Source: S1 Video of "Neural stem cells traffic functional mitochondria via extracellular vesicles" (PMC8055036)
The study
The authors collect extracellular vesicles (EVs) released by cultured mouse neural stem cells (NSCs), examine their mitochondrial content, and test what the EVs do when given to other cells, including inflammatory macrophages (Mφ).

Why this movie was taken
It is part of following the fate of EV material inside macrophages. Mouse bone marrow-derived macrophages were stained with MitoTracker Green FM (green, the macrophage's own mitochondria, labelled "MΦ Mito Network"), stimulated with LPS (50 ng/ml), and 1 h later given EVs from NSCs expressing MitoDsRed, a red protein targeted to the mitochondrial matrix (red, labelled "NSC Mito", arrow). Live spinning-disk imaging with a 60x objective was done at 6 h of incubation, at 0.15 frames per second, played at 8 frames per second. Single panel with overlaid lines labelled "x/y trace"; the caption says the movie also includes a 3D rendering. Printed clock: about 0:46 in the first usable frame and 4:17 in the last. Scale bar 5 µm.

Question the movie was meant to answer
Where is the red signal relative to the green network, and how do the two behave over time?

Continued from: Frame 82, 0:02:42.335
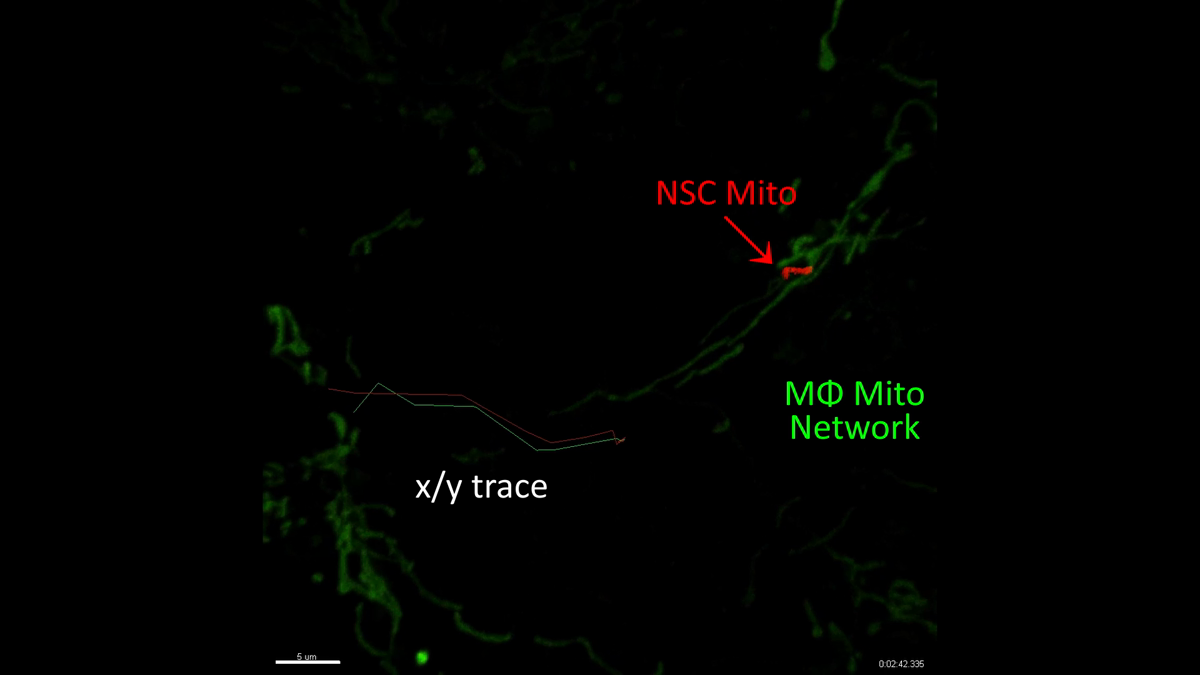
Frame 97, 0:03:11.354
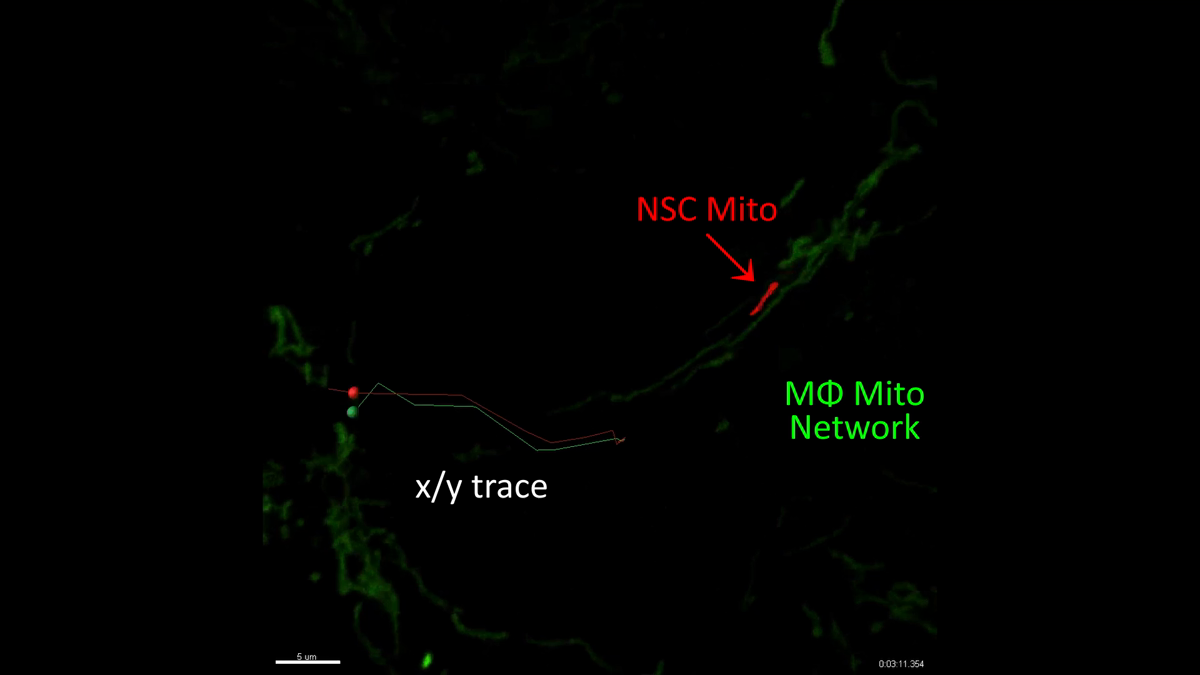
The NSC-derived body completes its turn and runs along the same course as the host bundle, just beside it. Its hooked front leads, advancing about 1 µm by 2:49, while the rear lags. After a slower step, the rear swings into line by 3:04, straightening the body. Both ends then move together, the front about 1.7 µm in 7 s (roughly 0.23 µm/s) and the rear slightly less, as length recovers to just over 3 µm. This order favours a front turning onto a new track over one compressed against an obstacle. Motors probably pull it along microtubules parallel to the bundle.

The front meets the near end of the thin host mitochondrion around 2:56–3:04, then slips past it, so that by 3:11 the body lies between this tubule and the main bundle. The two organelles touch or nearly touch without visibly joining. The curled host mitochondria stay behind, opening a gap at the body's rear, and the bundle's far tip shows no net advance. MitoTracker overlap is gone although the bundle alongside is still clearly labelled, so contact at the convergence looks transient, with no visible MitoDsRed left there. The new trace markers lie far from the body and cannot by themselves show co-movement.

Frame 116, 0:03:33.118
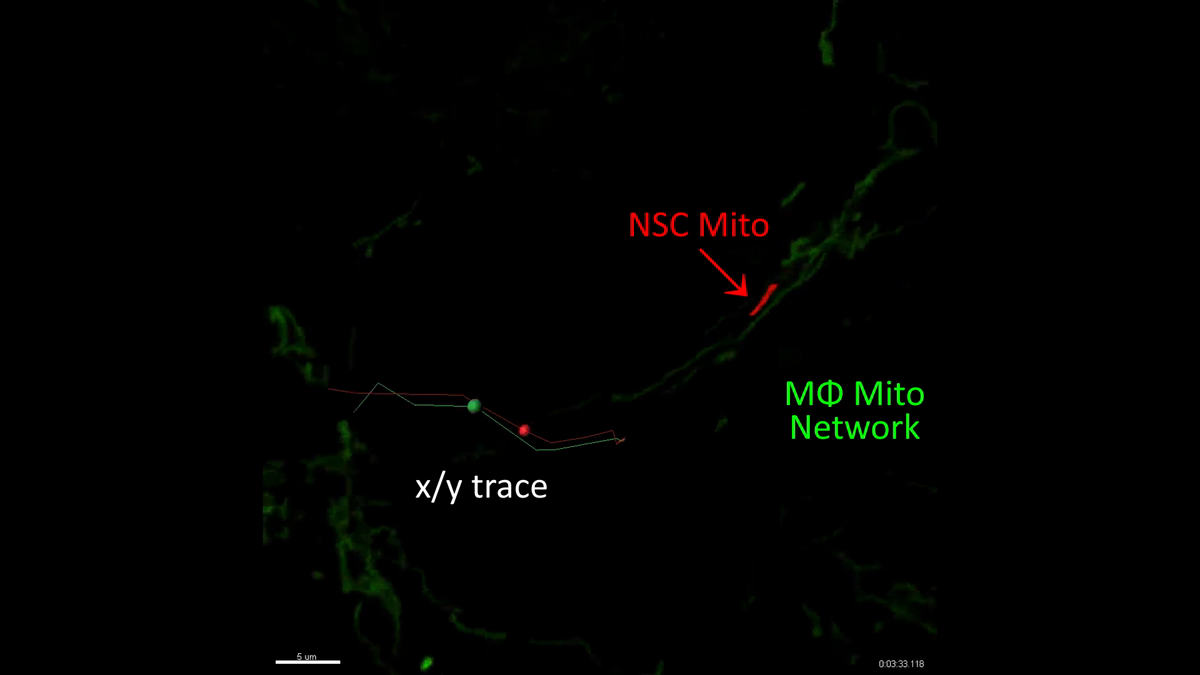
The NSC-derived body has stopped again, this time beside the host bundle instead of at the mitochondrial convergence. After its fast run, neither end shifts by more than about 0.2 µm in nearly 22 s and its length stays near 3 µm; it only bends slightly and straightens. Unlike the first pause, it does not compact, so there is no sign here of tension release or of a rear pushing into a held front. Motors may have detached or be balanced by opposing motors, or a tether may hold the body.

The neighbouring host mitochondria are also nearly still, and such shared stillness cannot show coupling. Far ahead of the body, however, the bundle's long mitochondrion changes: at a thin kink about 4 µm behind its far tip, a MitoTracker gap of about 0.8 µm opens by 3:33. It may be starting to divide, or the neck may only have become too thin or dim to see. No MitoTracker overlap is evident on the body and MitoDsRed stays confined, though the dimming host signal makes weak overlap harder to detect.

The trace markers advance over 10 µm while the body rests, so the traces cannot be this body's path at the image's own scale and timing.

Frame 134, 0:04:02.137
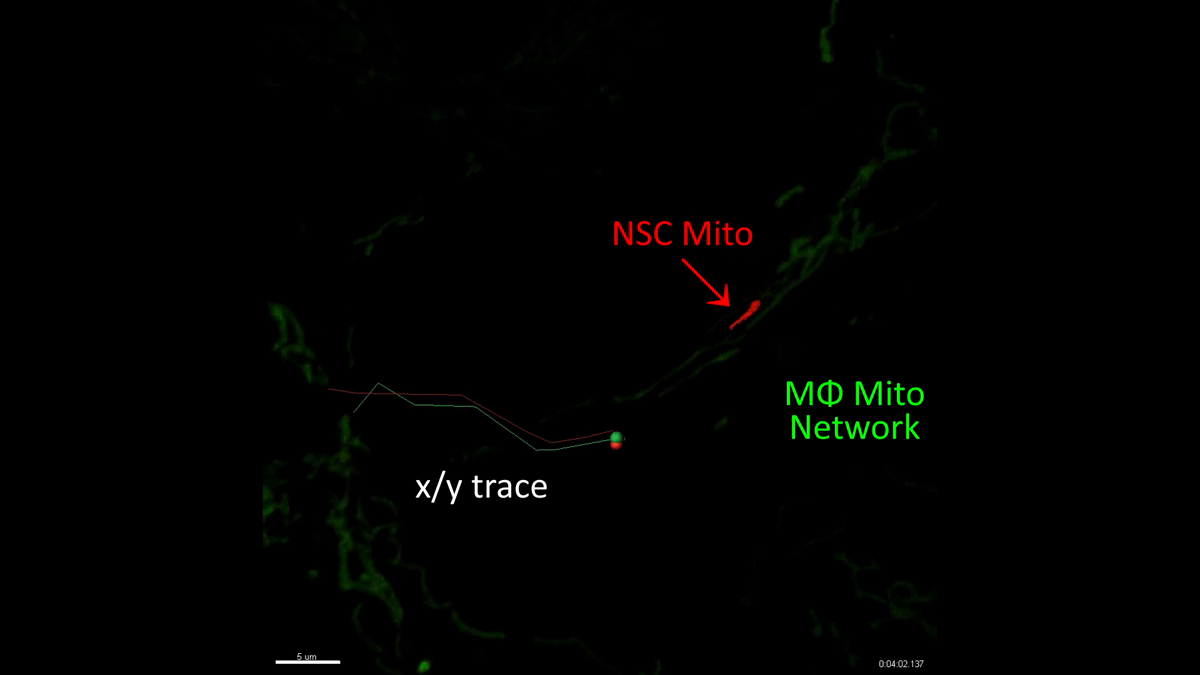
The NSC-derived body ends its pause and resumes travel beside the host bundle, now as a slow, fairly steady glide. It hardly moves until 3:40, then both ends advance about 1.7 µm by 4:02, at roughly 0.08 µm/s, about a third of the speed of its fastest runs. Length stays near 3 µm, so it is carried as a unit, with a tapered front and thicker rear. It also rotates slightly to follow the bundle's curve, which fits motors on microtubules parallel to it; drag or intermittent motor engagement could explain the lower speed.

The macrophage's long mitochondrion meanwhile appears to divide. Its end piece, about 4 µm long, moves roughly 1 µm away by 3:47, the gap widens to about 1.5 µm and persists, and the facing end of the main part becomes a rounded knob. Separation with movement makes fission more likely than a dim neck, although membranes are unlabelled. LPS promotes mitochondrial fission in mouse macrophages within 6 h in other work (PMC12539210), but one event cannot be assigned to it. The body lies many micrometres away and the bundle beside it makes no matching advance, so this is not joint travel. A narrow gap separates body and bundle, and MitoTracker overlap is barely detectable, although the host signal is dim. The evidence still favours shared tracks over coupling or matrix mixing. The trace markers meet near the path's end, but no corresponding meeting of organelles is visible.

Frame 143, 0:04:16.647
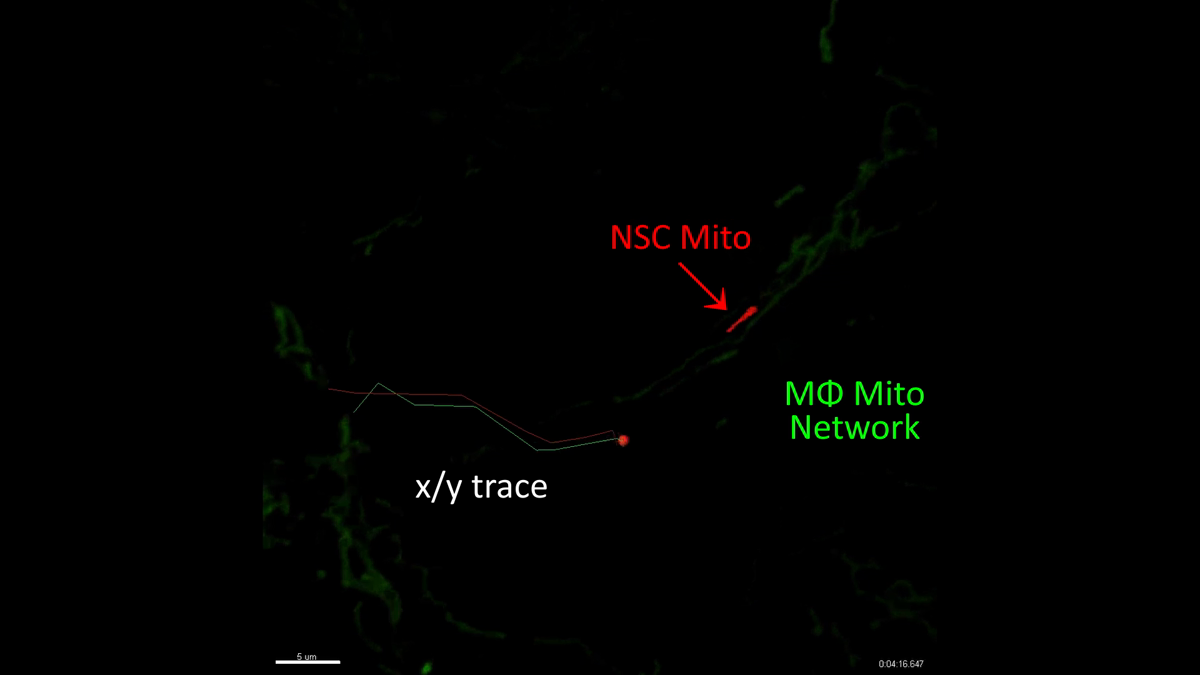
The NSC-derived body has slowed from its glide to a near stop beside the host bundle. It does not move until 4:09, then creeps about 0.4–0.5 µm in the same direction by 4:16, straightening slightly with its length still close to 3 µm. Averaged over the interval, that is about 0.03 µm/s, less than half the speed of the preceding glide, so its motors are probably pulling only intermittently, or drag or a weak tether opposes them.

The macrophage's bundle stays in place, with its end piece still separated from the long mitochondrion, and MitoDsRed remains confined to the body. MitoTracker overlap is not evident, although the dim host signal limits this reading. The trace markers now coincide, yet the body does not visibly merge with a host mitochondrion.

Over the whole recording, the body remains discrete, touches or overlaps host mitochondria transiently, and makes stop-and-go runs alongside them. Shared microtubules explain this better than stable coupling or fusion, but two-colour imaging alone cannot distinguish a free mitochondrion from one enclosed in a tubular endosome.

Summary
LPS-stimulated macrophages keep a largely tubular mitochondrial network, and one of them appears to carry an NSC-derived MitoDsRed body along part of it. The body begins bent against host mitochondria (0:46), stretches into a rod about 3 µm long (0:53) and travels to where the host mitochondria converge (by 1:22). It pauses and compacts to about 2.7 µm (to 1:51), then re-stretches as it restarts (1:58). It later swings off the bundle's line and hooks (2:27–2:42), straightens, slips past a thin host tubule and runs beside the host bundle (2:49–3:11), rests (to about 3:40), glides, and nearly stops (4:16). Net displacement is about 14 µm in 3.5 min, always broadly in one direction, with runs of 0.1–0.25 µm/s. Host mitochondria curl, branch and shift locally, but the bundle beside the body does not travel with it. Near the bundle's far tip, a long host mitochondrion probably divides: a gap opens by 3:33 and its end piece, about 4 µm long, moves about 1 µm away by 3:47. Motors on microtubules parallel to the bundle probably drive the body's runs, although microtubules and motors were not labelled. The body stays discrete throughout.

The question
The movie answers this partly. It clearly places the NSC-derived body against or just beside the macrophage network. Partial MitoTracker overlap is present from 0:46 to 2:20 but keeps changing position: the middle is nearly free of it at 0:53, most of the rear half at 1:08 and the front at 1:58. It is slight at 2:27–2:42 and gone at 3:11, while the bundle alongside is still clearly labelled. That pattern fits host mitochondria lying over or under the body better than a shared matrix. The two share a course, yet the body slides past host mitochondria that mostly stay in place (1:08–1:22, 2:49–3:11, 3:40–4:02). Stable coupling or joint travel is therefore not evident. MitoDsRed does not visibly spread, so fusion is unsupported, though brief contact or weak transfer cannot be excluded. Fading host signal, probably bleaching, weakens the absence of overlap in the last minute. The traces converge, but they do not match the body's visible path.

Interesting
The body stretches, recoils and hooks yet recovers a length near 3 µm. This could mean an intact, membrane-bound mitochondrion or a tubular endosome containing its matrix. I am confident of the deformation, though tilt may contribute, but not of the identity. Outer-membrane and endolysosomal labels, a membrane-potential dye and correlative electron microscopy would test it.

The body keeps one overall direction while the host mitochondria beside it remain largely in place. It might recruit motors differently, or lack the anchors that hold host mitochondria. I am fairly sure of the contrast, but it rests on one body. Tracking many bodies with labelled microtubules, a centrosome marker, nocodazole and motor inhibition would test it.

The long host mitochondrion parts at a kinked, thin neck. LPS promotes mitochondrial fission in mouse macrophages within 6 h (PMC12539210), but phototoxicity or local pulling could also cause it. I am fairly confident of the separation, less so of its cause. An outer-membrane label, DRP1 imaging and unstimulated or dimly lit controls would help.

The body pauses and compacts where host mitochondria converge, then leaves. The site could be a crowded microtubule crossing or a transient tethering point. I have low confidence in either, since a later pause occurs beside the bundle without compaction. Faster volumetric imaging with microtubule and ER labels, plus photoactivatable matrix protein to detect brief exchange, could separate them.

